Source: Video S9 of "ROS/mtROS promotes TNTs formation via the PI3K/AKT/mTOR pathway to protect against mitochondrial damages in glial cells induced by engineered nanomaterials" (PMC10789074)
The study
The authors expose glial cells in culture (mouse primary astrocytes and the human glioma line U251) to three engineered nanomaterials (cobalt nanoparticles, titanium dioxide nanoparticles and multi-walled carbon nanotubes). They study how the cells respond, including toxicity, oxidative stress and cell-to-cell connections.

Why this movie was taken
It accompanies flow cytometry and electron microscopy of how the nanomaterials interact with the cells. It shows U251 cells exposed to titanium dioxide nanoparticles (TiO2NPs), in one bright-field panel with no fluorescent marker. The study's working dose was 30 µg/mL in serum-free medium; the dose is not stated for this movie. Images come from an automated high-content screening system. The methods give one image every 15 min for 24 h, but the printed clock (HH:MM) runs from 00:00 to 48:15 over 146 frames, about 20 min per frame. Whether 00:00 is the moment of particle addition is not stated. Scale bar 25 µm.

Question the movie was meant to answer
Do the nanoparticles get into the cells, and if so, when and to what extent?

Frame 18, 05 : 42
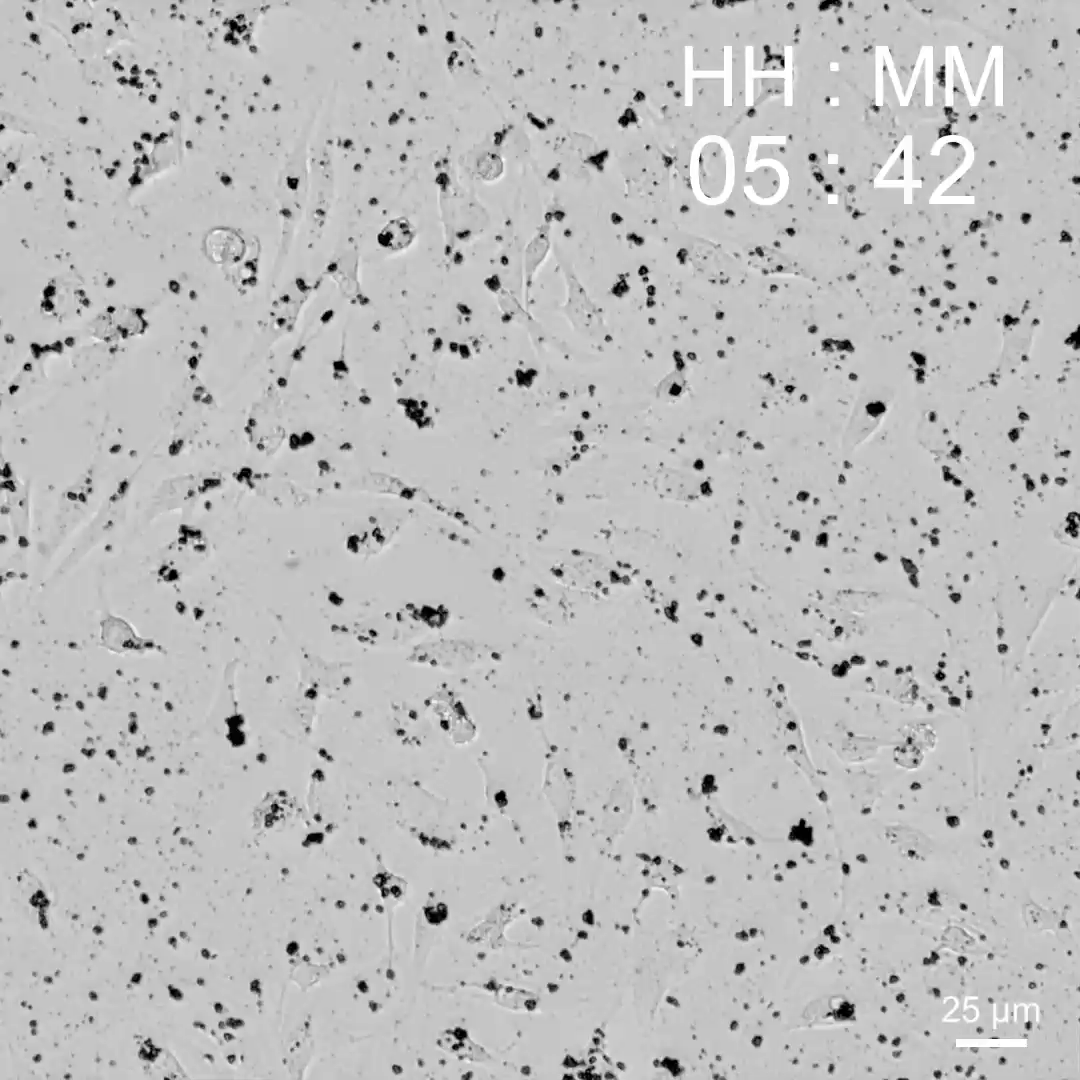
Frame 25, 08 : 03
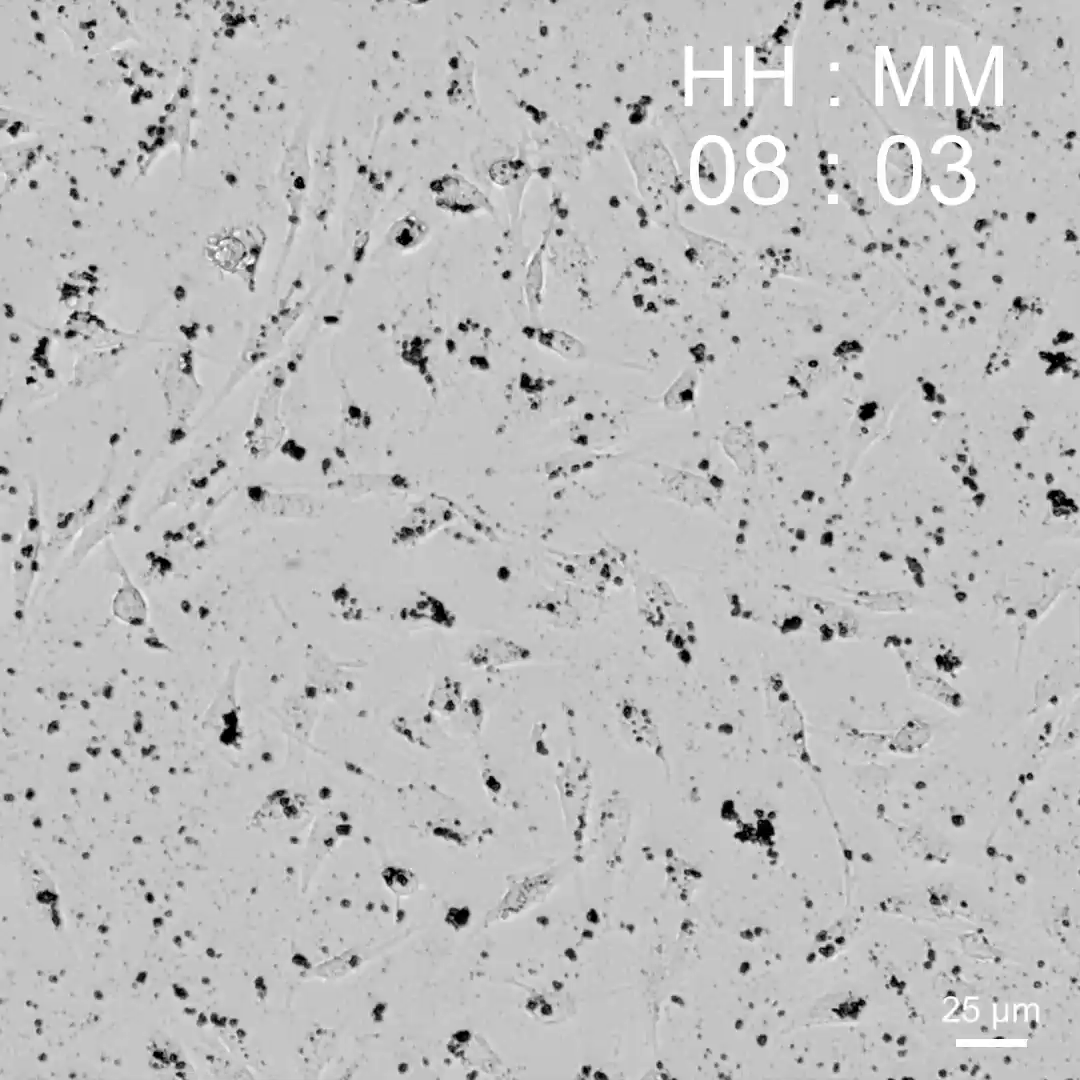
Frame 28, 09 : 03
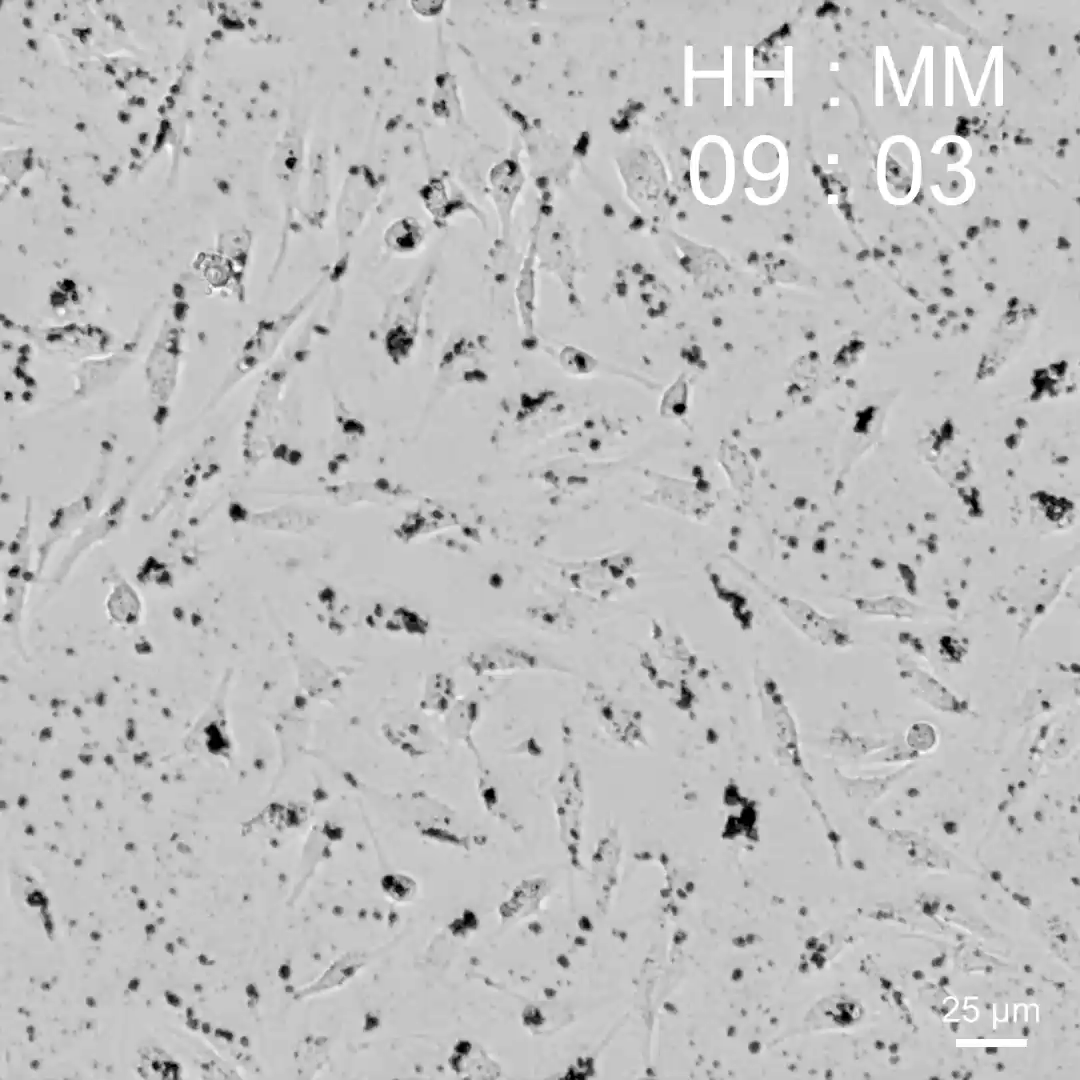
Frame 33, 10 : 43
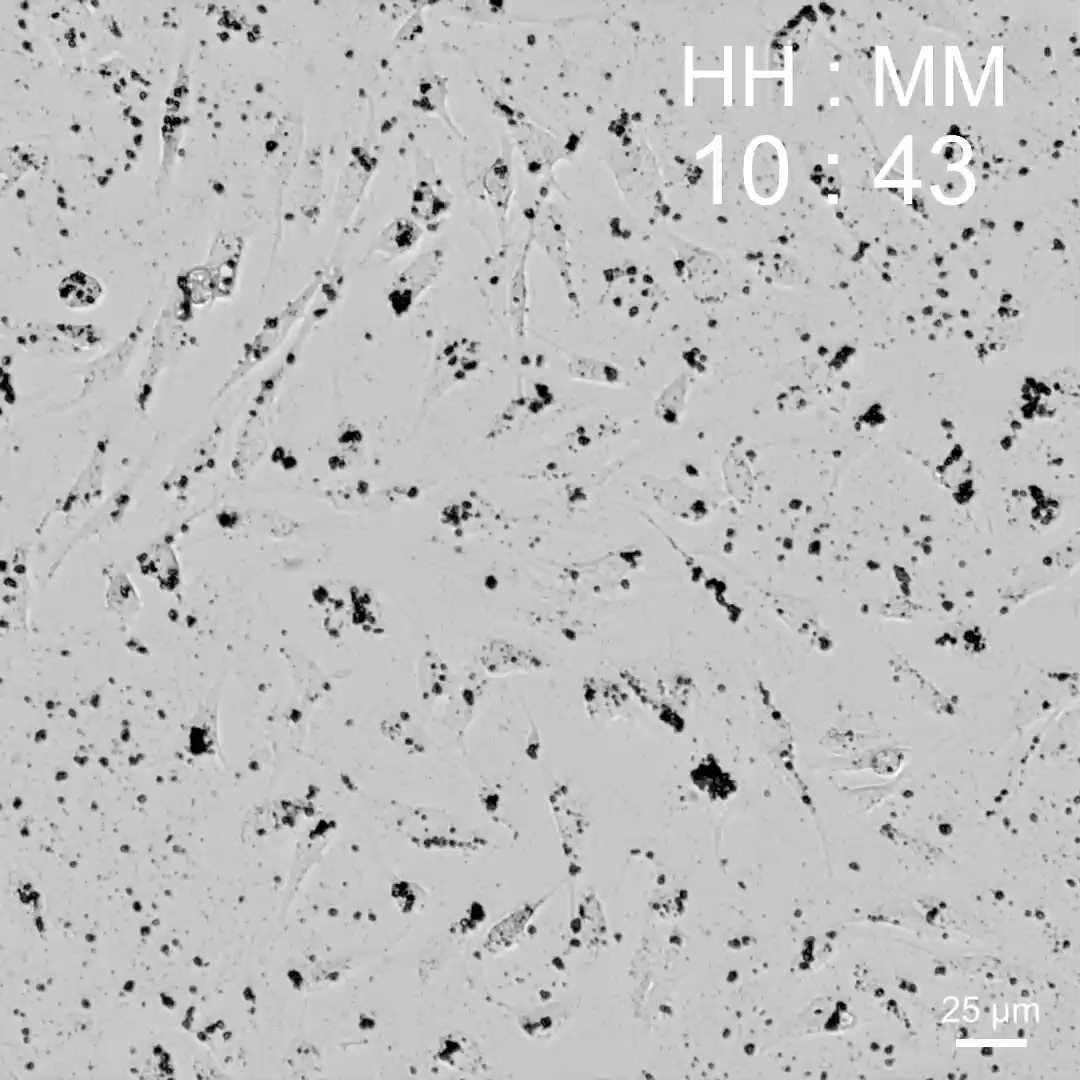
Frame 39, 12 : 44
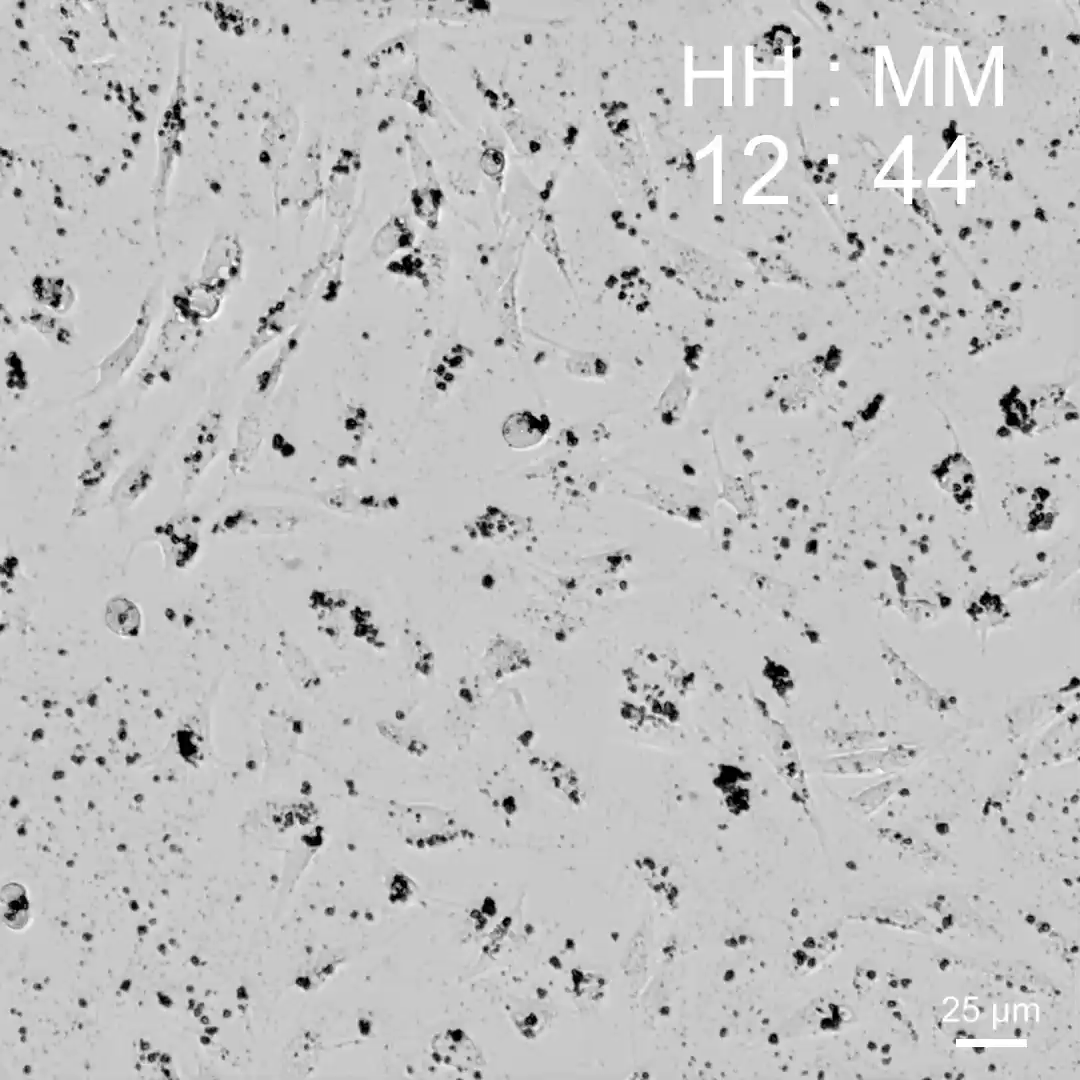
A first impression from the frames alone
Many furrowed cells return to what looks like a single outline. Seen: of about 23 furrowing cells followed, about ten look single after re-spreading and eight clearly end as two. Established: trapped asbestos fibres can make cytokinesis regress (PMC4891019). Inference: agglomerates at the waist could block abscission and give binucleate cells, a toxicity that viability tests would miss. Low confidence: lightly loaded cells also rejoin, daughters can overlap, and there is no untreated movie.

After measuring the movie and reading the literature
Many cells that seem to rejoin later separate
In one movie of particle-loaded glioma cells, 11 of 22 followed divisions clearly ended as two cells, at least 7 of these after looking like one cell for 20 minutes to about 9 hours, and only 4 of 22 still looked single at the end, so failed division is neither shown nor excluded.

Two tests that would settle this finding cannot be run: no nucleus can be counted, and no untreated U251 movie is listed. What follows concerns outlines in one movie.

Cells loaded with TiO2 agglomerates keep dividing. They round up, furrow with blebbing poles, and the two lobes often pull back together. The first reader saw this correctly. The lower-right cell is a dumbbell at frame 51 (solidity 0.84, axis ratio 0.47) and a smooth oval by frame 56 (0.97, 0.74).

Following cells for longer changes the count. Of 22 cells followed by eye, 11 clearly end as two, 4 probably do, 4 still look single and 3 cannot be scored. At least 7 of the 11 clear pairs passed through a single-looking phase lasting from one frame to about 26. The pair near (575,410) looked like one cell, yet is two parallel cells by frames 84-92. The below-centre cell, one of the finding's own examples, comes apart by frames 117-132. The capped cell becomes a pale spindle and a round loaded cell. So a single outline does not establish a single cell, and ten single of about 23 falls to 4 of 19 scorable. Overlap of sister cells is the simplest reading, but it is inferred.

Some results go against that reading. Three of the four single-looking cells stay so for about 29, 20 and 12 hours, as long as or longer than the slowest clear separation of about 11 hours. Two became rounder (axis ratios 0.97 and 0.81) than the two measured pairs that later separated (0.74-0.76). One or more may be real regressions. Against this, late double edges or a dark body beside a pale part could be two overlapping cells.

The proposed cause is untested. Three of the four single-looking cells have grains near the waist, but at least four pairs with waist grains end as two, and the longest-lasting single cell carried its large grains mainly at one pole. Baseline failure in U251, serum-free medium or imaging stress remain possible. The two other movies opened are astrocytes, with no division evident in sampled frames.

The source paper uses the movie for uptake timing; I found no division result in the keyword passages or Figs 4 and 9. Regression with chrysotile and long carbon nanotubes is in print. Nothing new is demonstrated here, beyond a caution that particle-loaded daughters can look merged for hours.

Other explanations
(1) True cytokinesis regression in a minority, at most 4 of 19 scorable cells.
For: one smooth outline within about 1-2 h of the furrow and no second cell seen for 12-29 h in three of them.
Against: late double edges in the lower-right cell (frames 131-143); a dark round body beside a paler part in (490,245) and left-half, which could be two cells; only about 20 frames of follow-up for (420,830).
Missing test: nuclear count. At least one real regression: about 60%. All four: about 15%.

(2) Agglomerates at the waist block abscission.
For: 3 of the 4 single-looking cells (left-half, (490,245), (420,830)) have grains at or near the waist.
Against: (510,465), (665,420), (655,745) and (40,905) also have waist grains and end as two; the longest-lasting single cell carried its large grains mainly as a polar cap, reaching one side of the waist at frame 52.
Waist load was not scored blind or for all 22, so no association is claimed either way. About 10%.

(3) Regression at a baseline U251 rate, or from serum-free medium or imaging. Untested, because no untreated U251 movie is listed; if regression is real, I judge it at least as likely as (2).

(4) One daughter engulfed by the other: ring within a ring at frames 112 and 118 of (490,245). Not resolvable; about 5%.

(5) Drift, defocus or splicing. Rejected.

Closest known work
PMC4891019 (opened), nearest: chrysotile in RPE-1 and LC-HK2; fibres in the bridge; about 20% of mitotic cells regressed to one multinucleate cell after 4-16 h in cytokinesis; multinucleation rose above control. Same: daughters come together after furrowing in particle- or fibre-loaded cells. Differs: fibres, and multinucleation was scored against controls; here compact TiO2 agglomerates, no nuclear label and no control.

PMC4910772 (opened): MWCNT in MDA-435 with labelled chromosomes; about 20 µm fibres in the contractile ring gave binucleate cells (0-3% of imaged cells); about 5 µm fibres passed to a daughter.

Left as new: nothing demonstrated. Regression with a compact oxide particle would be a new case of this known kind, but is untested here. Searches showed no TiO2 time-lapse match; the search covers only openly licensed titles and abstracts.

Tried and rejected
Template matching for mitoses was unspecific (16,925 hits, score peak near 0.57) and stopped at the time limit, 70 of 146 frames, so the census is by eye. My first crop missed the below-centre cell (redone). Projected area did not separate outcomes. Recovered outline shape was at first read as uninformative; that was too strong, since only two separating pairs and three single-looking cells recovered a high-solidity outline with usable segmentation, and two of the latter were rounder. The late component count separates E3, H3 and H4 but merges neighbours in F4, where the split is by eye. Nuclei could not be counted. A loaded round cell vanished between frames 53 and 54, probably detached; not counted.

